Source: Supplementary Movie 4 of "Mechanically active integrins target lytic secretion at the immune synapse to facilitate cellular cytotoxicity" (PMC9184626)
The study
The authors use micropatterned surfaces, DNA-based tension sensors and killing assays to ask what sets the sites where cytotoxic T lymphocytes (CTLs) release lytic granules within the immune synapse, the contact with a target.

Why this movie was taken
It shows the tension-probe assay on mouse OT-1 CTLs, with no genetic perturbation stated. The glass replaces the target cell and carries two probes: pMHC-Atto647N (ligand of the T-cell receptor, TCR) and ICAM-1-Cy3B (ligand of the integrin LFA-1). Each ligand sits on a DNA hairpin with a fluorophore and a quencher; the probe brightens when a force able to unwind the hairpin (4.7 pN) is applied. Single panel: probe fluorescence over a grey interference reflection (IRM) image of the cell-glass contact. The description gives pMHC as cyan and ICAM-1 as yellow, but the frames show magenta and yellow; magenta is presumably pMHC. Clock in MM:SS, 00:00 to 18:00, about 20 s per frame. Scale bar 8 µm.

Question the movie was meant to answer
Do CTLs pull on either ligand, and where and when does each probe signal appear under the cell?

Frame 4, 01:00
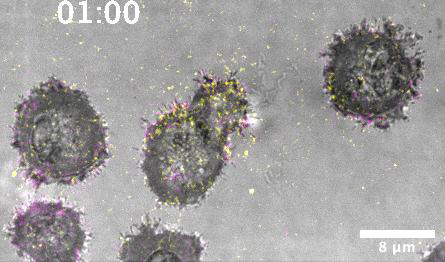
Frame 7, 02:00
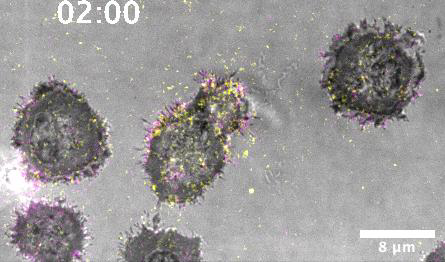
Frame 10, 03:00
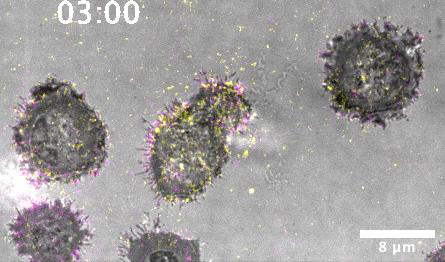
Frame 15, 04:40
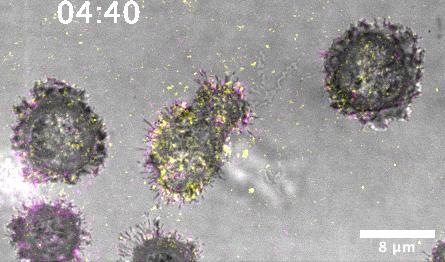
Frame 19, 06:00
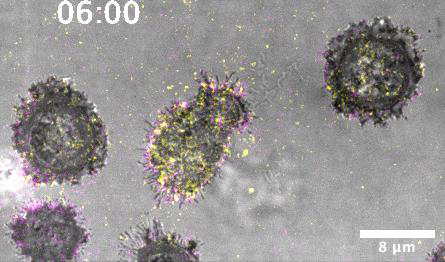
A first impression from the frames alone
At a retreating synapse edge, detectable force passes from LFA-1 to TCR. Seen: as the close contact peels back, first on the left (to about 04:00) and then below (to about 06:00), ICAM-1 signal leaves the vacated zone while pMHC signal rises on the fibres that stay attached. The same order on two sides makes chance less likely. Known: retraction fibres are thin processes under membrane tension, and integrins usually need an actin link to carry load. Inference: LFA-1 load needs the actin network of the contact, while TCR bonds stay stretched passively on anchored fibres, so some TCR force may come from retraction rather than active sensing. The lower-central CTL's nearly dark fibres show that fibres alone are not enough.

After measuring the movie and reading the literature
Integrin pull fades faster than TCR pull after retraction
Where a killer T cell's contact peels off the glass, pulling on the integrin ligand fell in 8 of 10 measurable cells and usually faded more than pulling on the antigen ligand, but a true switch from one to the other was seen only locally.

The claim that detectable force passes from LFA-1 to the TCR at a retreating edge does not hold as a rule. Pooled per cell, ICAM-1 loss together with pMHC gain was significant in 1 of 10 measurable talin-sufficient cells, a dim one; the featured cell lost ICAM-1 but its pMHC gain was not significant. Tests of mechanism (actin, myosin, membrane tension, probe density, signalling) cannot be run on these movies.

The first reader did see something real locally. On the central cell's lower edge, ICAM-1 signal climbs from 7 to 30 as the edge passes and falls to 8, while pMHC goes from about 1 to 23 and then 15-17; bare glass stays below 2. The left edge is similar but weaker. Both survive block bootstrapping; the cell's other three edges do not show it. ICAM-1 never reaches zero on the fibres.

A narrower pattern is more widespread. Aligned to detachment, ICAM-1 fell in 8 of 10 cells, and pMHC kept a larger share of its signal in 7 of 10: 3 of 5 in Movie 4 and 4 of 5 in Movie 6, whose channels are separate. In the one Movie 6 cell with long fibres, pMHC was 4.6 to 20-fold above the gaps at 4-12 px.

Several measurements cut against even this. ICAM-1 also sat on those fibres. pMHC fell after detachment in 3 of 5 Movie 6 cells, while pMHC at retained edges was rising. Relative to retained edges the Movie 6 difference narrows and reverses in one cell. In talin-deficient cells pMHC persisted in only 2 of 8, so TCR load outlasting detachment without talin is not general.

The best reading is that LFA-1 load fades faster than TCR load at retracting edges. The source shows talin is needed for LFA-1 pulling but not for TCR pulling in whole cells (Figs 6, 8), which is compatible with an actin-dependent LFA-1 load, but does not test it at fibres. Passive stretching of TCR bonds is only an idea; active pulling is at least as likely, and probe loss or a radial pattern carried along by the edge is not excluded.

The source does not describe or plot this in the text passages, tension-probe figures or supplement captions examined. PMC8880789 already maps distinct, transient LFA-1 and TCR forces in OT-1 cells, with LFA-1 at the lamella and TCR towards the back. What remains is a retraction-aligned difference in fading, from ten cells in two compressed movies: a modest new case of a known segregation.

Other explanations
1. Radial segregation that moves with the edge (pMHC outermost, ICAM-1 just inside), no special role for retraction. For: Movie 4 radial profiles, pMHC peaks about 4-8 px out, ICAM-1 at or inside the edge. Against: the lower vacated zone first carried ICAM-1. About 0.45, overlaps the best explanation.
2. Probe loss or bleaching at the edge (Cy3B/ICAM-1 ruptured or stripped). For: no probe-density control. Against: interior ICAM-1 rises in Movie 4. About 0.2, not excluded.
3. General rise of pMHC tension. For: interior and retained-edge pMHC about double in Movie 6 and normalising narrows the difference. Against: Movie 4 interior pMHC flat at 4.4-4.9. About 0.2 as the main cause in Movie 6.
4. Movie processing: colour blocks in Movie 4; black clipping in Movie 6 (44% of ICAM-1 and 62% of pMHC background pixels). About 0.15.
5. Active pulling by actin-rich fibres or filopodia rather than passive stretch: about 0.4, not testable here.
6. Shed TCR-rich microvilli holding probes open (known particles, PMC6128830): about 0.1; fibres look attached.

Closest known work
Nearest: PMC8880789 (opened). Same: dual 4.7 pN Cy3B ICAM-1 and Atto647N pMHC probes, OT-1 cells, time-lapse; LFA-1 and TCR forces spatially distinct and transient; LFA-1 mainly at the lamella, TCR at the focal zone towards the back; separate cytoskeletal coupling. Different: naive migrating cells; LFA-1 also pulls in the focal zone; no retraction-aligned fading or fibres in the passages read. Left as new: the retraction-aligned difference in fading and TCR load on fibres in one raw-channel control cell.
PMC6128830 (opened): TCR-rich microvilli left behind, LFA-1 dependent, no force.
PMC12633340 (opened by keyword): CAR force needs actin polymerisation; nothing on retraction.
PMC9184626 (source, opened): talin dependence of LFA-1 but not TCR force.
PMC5062559, PMC4167701, PMC5109487: abstracts only; LFA-1 tension in migration, filopodial integrin adhesions, integrin tension outside focal adhesions.

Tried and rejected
Hand-off as a general rule: rejected (1 of 10 cells). TCR load persisting without talin as a rule: dropped; kept in 2 of 8 cells, significant fall in 6 of 8. The talin CR fibre values vary: cell A 15-79, including 15 at frames 27-29; top-left 46-115 with samples down to 9 px and ICAM-1 there up to 28. Retained ICAM-1 fraction in Movie 5 means little at near-zero signal, 86% black background. Min-based colour indices were replaced by linear unmixing. Pooled Movie 4 pixels included a false mask tail by the upper-right cell, removed in a check. A check ICAM-1 values in Movie 6 lack background subtraction; a check repeats them. Frame 1 magenta is high everywhere and not used as baseline. Cells were split by nearest hand-set centre; touching cells may exchange some pixels.

